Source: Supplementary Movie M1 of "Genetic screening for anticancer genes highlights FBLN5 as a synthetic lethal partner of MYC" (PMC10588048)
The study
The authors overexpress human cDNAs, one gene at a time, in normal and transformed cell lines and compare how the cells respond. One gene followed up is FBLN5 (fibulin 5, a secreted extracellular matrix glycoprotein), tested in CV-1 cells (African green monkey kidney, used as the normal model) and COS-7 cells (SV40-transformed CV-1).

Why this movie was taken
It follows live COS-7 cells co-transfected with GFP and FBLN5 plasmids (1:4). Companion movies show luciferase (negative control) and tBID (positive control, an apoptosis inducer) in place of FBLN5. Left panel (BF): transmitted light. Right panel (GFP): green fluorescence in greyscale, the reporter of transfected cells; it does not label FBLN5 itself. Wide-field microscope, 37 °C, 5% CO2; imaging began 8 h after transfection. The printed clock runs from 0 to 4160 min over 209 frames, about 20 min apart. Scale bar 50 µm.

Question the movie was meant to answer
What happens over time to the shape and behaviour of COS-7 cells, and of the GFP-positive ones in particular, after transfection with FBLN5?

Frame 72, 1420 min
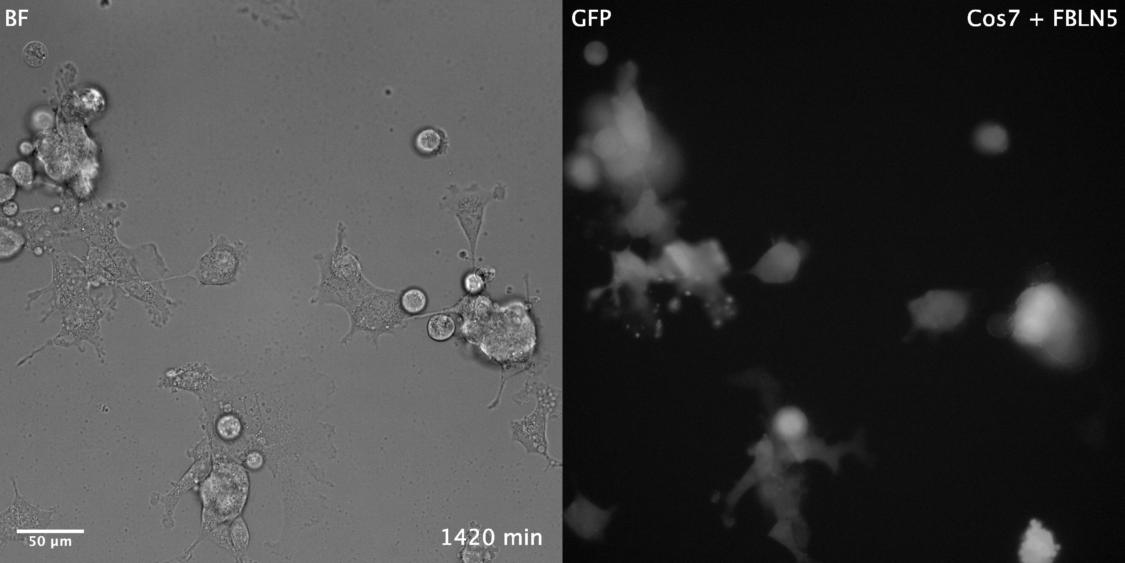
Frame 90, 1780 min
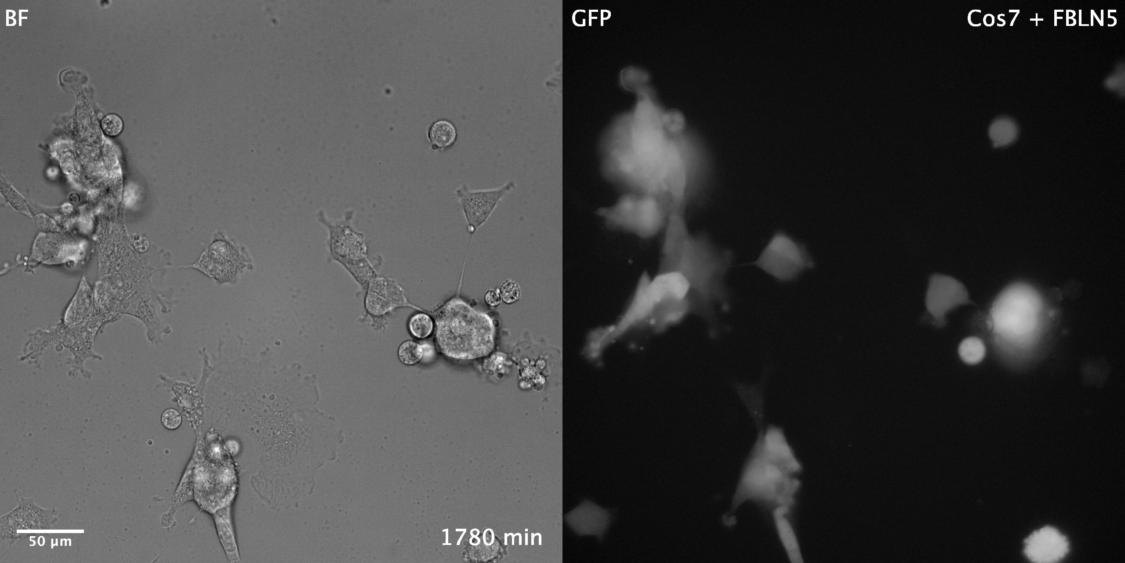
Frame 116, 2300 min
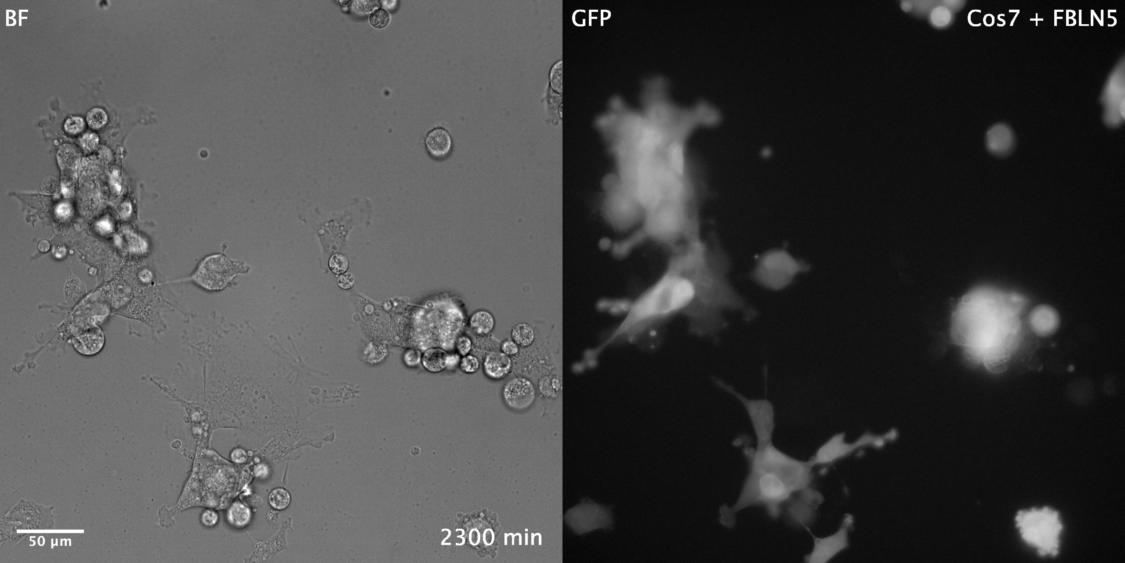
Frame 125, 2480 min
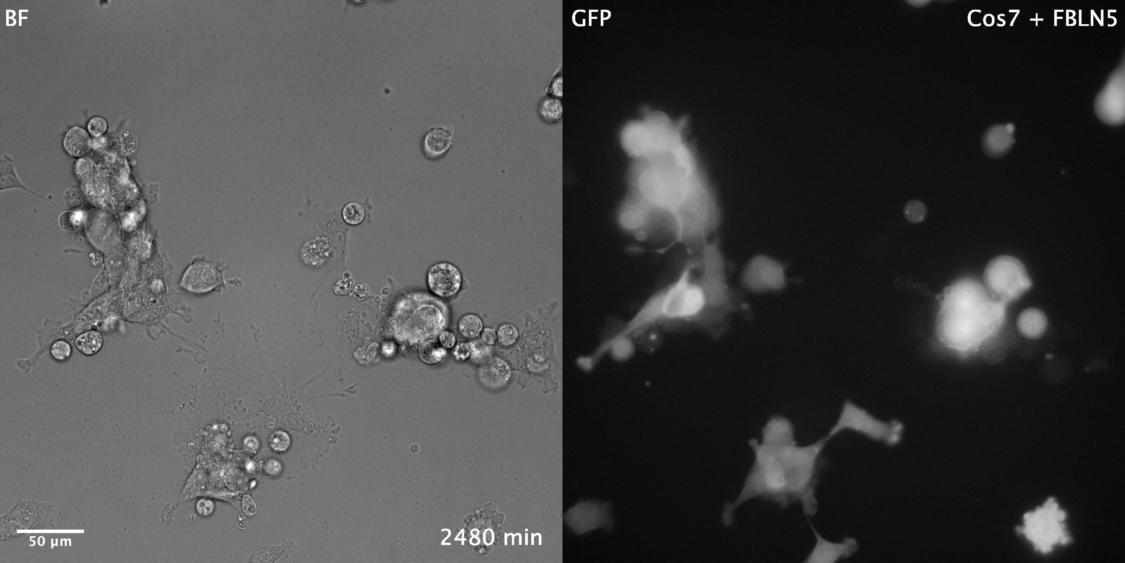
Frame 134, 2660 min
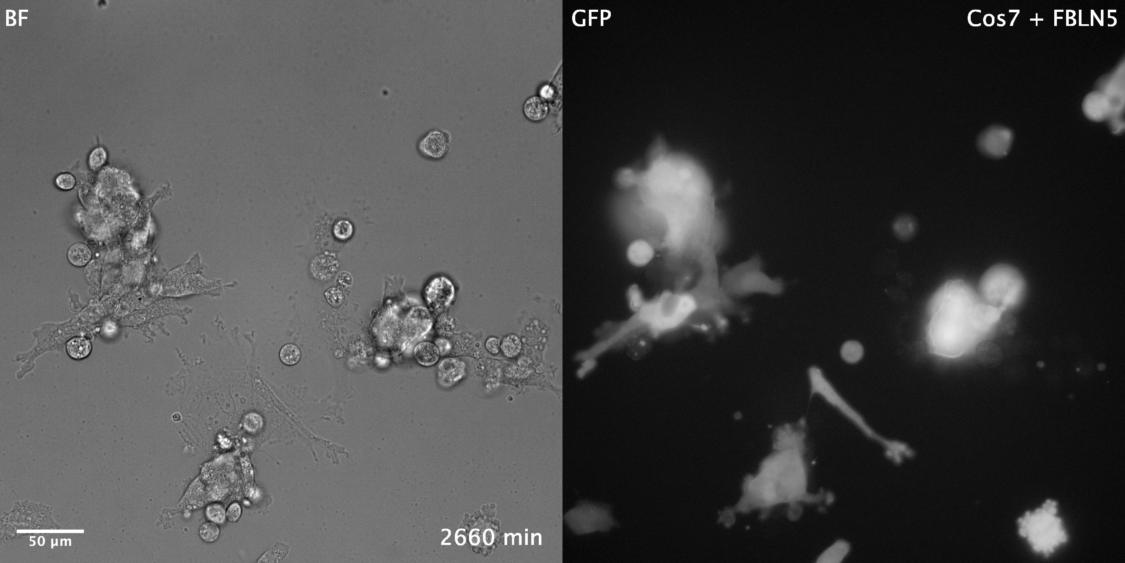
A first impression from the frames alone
The three separate cell clusters converge on one another over about two days. Seen: read roughly from the contact sheets against the scale bar, the upper cluster travels toward the other two, the large cluster moves inward and the lower cluster moves up between them. All three pairwise distances shrink by about 35-50% between 1180 and 4160 min. The lower-edge GFP-positive cell and fixed specks barely shift, so stage drift does not explain it. GFP-filled threads and processes link or reach between clusters from about 2960 min. Inference: the clusters may pull on each other through cell bridges or a shared, unseen matrix (fibulin-5 is a matrix protein), or they may sense one another. With only three clusters, chance is possible, and gain or loss of cells at their edges shifts their centres. The notes treat the motions separately and never report the convergence.

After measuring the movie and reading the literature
Cell clumps end closer, one by a jerk
Three clumps of cells do end up closer together after two days, but through separate episodes, including one sudden 41-micrometre jerk of a clump that left its tail behind, and clumps in both control movies also approach each other.

The steady, mutual convergence proposed by the first reader does not stand, although its start-to-end numbers do. This is one field with three clumps, and the decisive tests (many fields, laser cutting, traction or matrix imaging) cannot be run on it.

COS-7 cells here gather into compact clumps that shed round cells and send out processes. Between 1180 and 4160 min all three gaps shrink, by 41, 48 and 47%, and GFP-based tracking agrees. Drift is at most 4 µm. But the gaps shrink at different times. The upper and large clumps approach mainly before frame 100; the upper and lower mainly around frames 130-150. The large and lower clumps stay about 220 µm apart from frame 72 to 172, widening 16% from frame 100, and later re-widen from 103 to 134 µm. Frame 60 is also a helpful start, with one clump cut by the field edge and another touching it. Rotating the tracks at random gives P between 0.02 and 0.18, borderline for a pattern selected by eye.

The late closure of the third gap is dominated by one event. Between frames 187 and 188 the lower clump moves 41 µm, while nine other objects move at most 5.9 µm and the large clump 2.7 µm. A fragment remains where its rear had been. This argues against flow and resembles recoil after loss of a rear attachment. Tension was not measured. The large clump did not move in response, so a pull between clumps is not shown; the front anchor may be the substrate or a neighbouring cell. The lower clump then drifts back 36 µm, after a floating fourth clump has landed above it.

The controls count against a fibulin-5 effect. In 2 of 2 live control movies at least one pair approaches: a tBID pair merges, another approaches then separates, and a luciferase pair closes about 30% while a second scarcely changes. These are by-eye readings.

The paper counts clustered cells as dead and cites the movies only for death-related shape change. Its supplement adds that GFP is displayed logarithmically, and its video abstract has no data in the sampled frames. Coalescing clusters are known in 3D culture, aggregation on adhesive surfaces too, and recoil on trailing-edge failure in single cells. What is left is one jump by a whole clump, seen once, with its cause untested.

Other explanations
Not mutually exclusive.
1. Clumps pull on each other through cell bridges (about 20% as a real contributor). For: U-L GFP thread in frames 150-180; chain of cells between L and R at the jump. Against: RL does not shorten before the jump, R does not move when L does, and while the U-L thread is visible L's heading at the jump is away from U (19° against 118°). GFP display is log10, so thread brightness is not thickness.
2. Shared fibulin-5 matrix (about 4%). For: FBLN5 is secreted matrix. Against: no matrix imaged; controls approach too.
3. Sensing at a distance (about 5%). For: known in 3D tumour cultures. Against: long flat phases, reversal of L.
4. No interaction, chance plus field selection, as the full account of the net approach (about 50%, a form of the best explanation). For: P up to 0.18, truncated starts. Against: P = 0.02-0.06 in other windows.
5. Fluid flow moving L (about 7%). Against: 9 of 9 other objects, including loose round cells, move at most 5.9 µm in that interval. For: a loose clump floats through three frames later.
6. Stage drift: excluded.

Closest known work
Nearest for the approach: PMC10483614 (opened): distant cancer cell clusters migrate together and coalesce through protrusions. Same outcome; differs in 3D gel, many clusters, statistics and a soluble signal.
PMC4607978 (opened): 3D PC3 aggregation beyond random motion, diffusible attractant.
PMC3422298 (opened): MDCK aggregation on adhesive surfaces set by motility and contact lifetime.
PMC7001941 (opened): glioma aggregates on adhesive hydrogel move as wholes, modelled as random motion.
Nearest for the jump: PMC6414652 (opened): trailing-edge failure and sudden recoil in single cells in fibre matrix; it discusses Chen's retraction-induced movement of chick fibroblasts on rigid glass.
Left as new: only that a whole clump, not a single cell, makes such a jump (1 event). All were read as passages, not in full. Searches 18-20, 27, 28, 34, 37 returned nothing on FBLN5 and clump convergence.

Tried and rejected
Narrow-window BF tracking stuck to bright round cells; replaced. L track after frame 192 in a check jumped to the landing clump; re-seeded. Automatic control tracking hopped between objects; by-eye distances used, so no statistical comparison of FBLN5 with controls was possible. Steady mutual attraction rejected: RL flat or widening over frames 72-172. Clump-to-clump pull as cause of the jump not upheld: R moved only 2.7 µm. My earlier wording of a clump catapulted toward another clump is withdrawn.

